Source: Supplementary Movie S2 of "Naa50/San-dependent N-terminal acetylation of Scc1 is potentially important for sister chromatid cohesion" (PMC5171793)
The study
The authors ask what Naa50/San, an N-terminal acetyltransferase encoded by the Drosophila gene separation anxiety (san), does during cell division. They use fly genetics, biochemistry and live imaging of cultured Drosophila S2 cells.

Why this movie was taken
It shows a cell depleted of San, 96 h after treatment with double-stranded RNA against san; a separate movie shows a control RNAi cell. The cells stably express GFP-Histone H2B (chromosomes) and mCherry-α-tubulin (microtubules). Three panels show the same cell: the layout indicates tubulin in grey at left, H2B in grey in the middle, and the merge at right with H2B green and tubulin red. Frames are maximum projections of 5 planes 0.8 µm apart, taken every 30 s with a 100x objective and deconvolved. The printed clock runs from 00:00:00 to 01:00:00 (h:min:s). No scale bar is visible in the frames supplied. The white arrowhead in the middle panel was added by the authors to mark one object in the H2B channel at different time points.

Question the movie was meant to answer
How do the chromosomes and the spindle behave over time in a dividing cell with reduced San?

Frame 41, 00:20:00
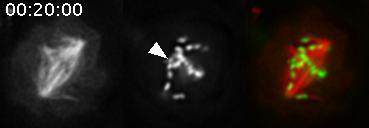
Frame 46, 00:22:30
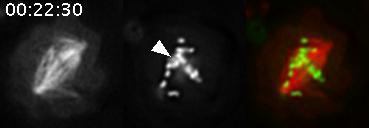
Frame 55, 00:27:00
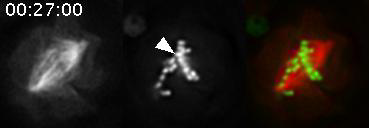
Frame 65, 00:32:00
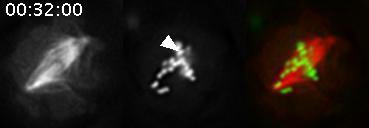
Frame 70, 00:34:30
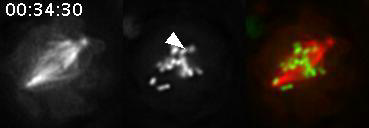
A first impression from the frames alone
Some or all of the rod that reaches the opposite pole may be chromatin returning to a pole it had left, rather than the arrowed body crossing over. Seen: three bodies lie in a string near the opposite pole at 15:30-17:00. Two of them move into the clump by about 21:30. A body projects from the row on that side at 24:00-27:00 and draws in. A faint body emerges on the same side by 32:00 and leads the outward movement that becomes the marked rod by 36:00. The arrowed body itself cannot be resolved from about 22:30 to 34:00. Inference: the leading body, and possibly the marked one, could be the earlier opposite-pole chromatin shuttling back. The pole-to-pole reading would then rest on an identity swap inside the clump. This matters because crossing is the strongest visual argument for a lone chromatid.

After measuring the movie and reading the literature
Marked chromatid crossing is not proven here
In one dividing fly cell, the chromosome piece said to cross the spindle is lost inside a clump on the way, and a piece that had just left the far pole may be what goes back there.

The test that would settle this, blind 3D tracking in the original stacks, cannot be run here. The substitute, linking blobs in the projection, found no unique source for either part of the rod. All that follows concerns one event in one cell.

The authors mark a small piece of chromatin that starts at the lower-left pole of a San-depleted S2 cell and ends near the upper-right pole. I worked in the merge panel, which has no arrowhead. Three bodies lie near the upper-right pole at 17-19 min. The outermost fades in place, the inner joins the central clump at about 22 min, and the middle one draws back slowly and reaches the clump edge at about 28 min. The later "projecting" body is this same one. After about 2 min in which it cannot be separated, a faint body emerges at 30:30 on the same side and leads the rod outward. The pole hardly moves.

I think the leading body is probably chromatin returning to the pole it had left (60%). Just before it emerges, the returning body is its cheapest source, by a narrow margin (62-66 against 69-76). Against this, over the longer interval a clump body at (55,49) is the cheapest source of both knots, and at strict limits the lead knot links to nothing.

The marked knot stays unassigned: arrowed body 40%, returning chromatin 35%, other clump chromatin 25%. The arrowed body's contrast drops at about 17:30, and it is always the costlier source. Its arrowhead is missing on f64 and jumps 4-6 px close by. H2B signal does not decide.

In 2 of 3 other San movies opened (S3, S4) the marked body also passes through a plate or clump. In S6 the marked centromere dot moves outside the clump from 0.34 to 0.76 of the pole-to-pole axis between f20 and f32, 35-62 px off that axis. It first sits in an unresolved pair and moves 13 px in one step, so S6 shows one of the two dots passing mid-spindle, not a full pole-to-pole trip.

The paper reports oscillation but not this ambiguity, and Fig. 2B skips 13-35 min. Chromatids moving between poles after cohesin loss were already described in Drosophila (PMC2258333). What is new is a caution about one illustration. The mechanism and chromatid status were not tested, and the paper's cohesion claim also rests on counts across cells (Figs 2G, 3F, 7H).

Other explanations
For the marked knot (exclusive):
(a) Arrowed body crossed (authors): about 40%. For: a blob at (55,53)-(58,52) persists f61-69 and becomes the marked knot; the authors may have used z-stacks. Against: needs a jump (50,61) f52 to (55,54) f55; highest link cost; knot brighter (3.9k against 2.6-2.7k).
(b) Returning opposite-side chromatin (inner or middle body): about 35%. Link cost 66-81, not unique.
(c) Other clump chromatin: about 25%. Cheapest link of all (60).
For the arrowed body: it may never have left its side; a greedy link ends on a bead near (48,60), f44-72. Weak: LoG only 4-11 at f36-50 and the bead then brightens to 12-19, so another body may have joined. About 25%.
For the lead body: (d) other clump chromatin, about 25%, cheapest from f41 (94); (e) outermost body refocusing, about 10%, against it the emergence at the clump edge; (f) spindle shortening or tilt, about 5%, against it the steady pole position.

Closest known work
PMC2258333 (opened, passages): after Rad21 cleavage in Drosophila, individual chromatids lose attachment, sometimes reorient and move between poles. This is the nearest known result: same kind of movement, different perturbation. What is left as new is only the identity doubt in this movie.
PMC5171793 (source, opened): reports oscillation, does not ask which body crosses.
PMC3149067 (opened, passages): single chromatids scatter in arrested human cells; no identity question in the passages read.
PMC6168270: title and opening only.

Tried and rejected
H2B fingerprint: does not decide (2.6k, 3.1k, 3.3k, 3.9k). String against rod signal: 14.2-16.9k against 15.6-17.7k, but boxes differ and the outermost body had faded. Blob linking: no unique source; controls gave 1 source (polar dot) and 1-3 (neighbouring rod). PCA spindle-axis kymograph failed on several frames. First S6 pole detection failed (wrong right pole) and was replaced by local pole maxima. My earlier statement that S6 shows a fully resolved crossing is narrowed. My earlier 75% and 0.3 are lowered. Searches found no nearer paper on this identity question.

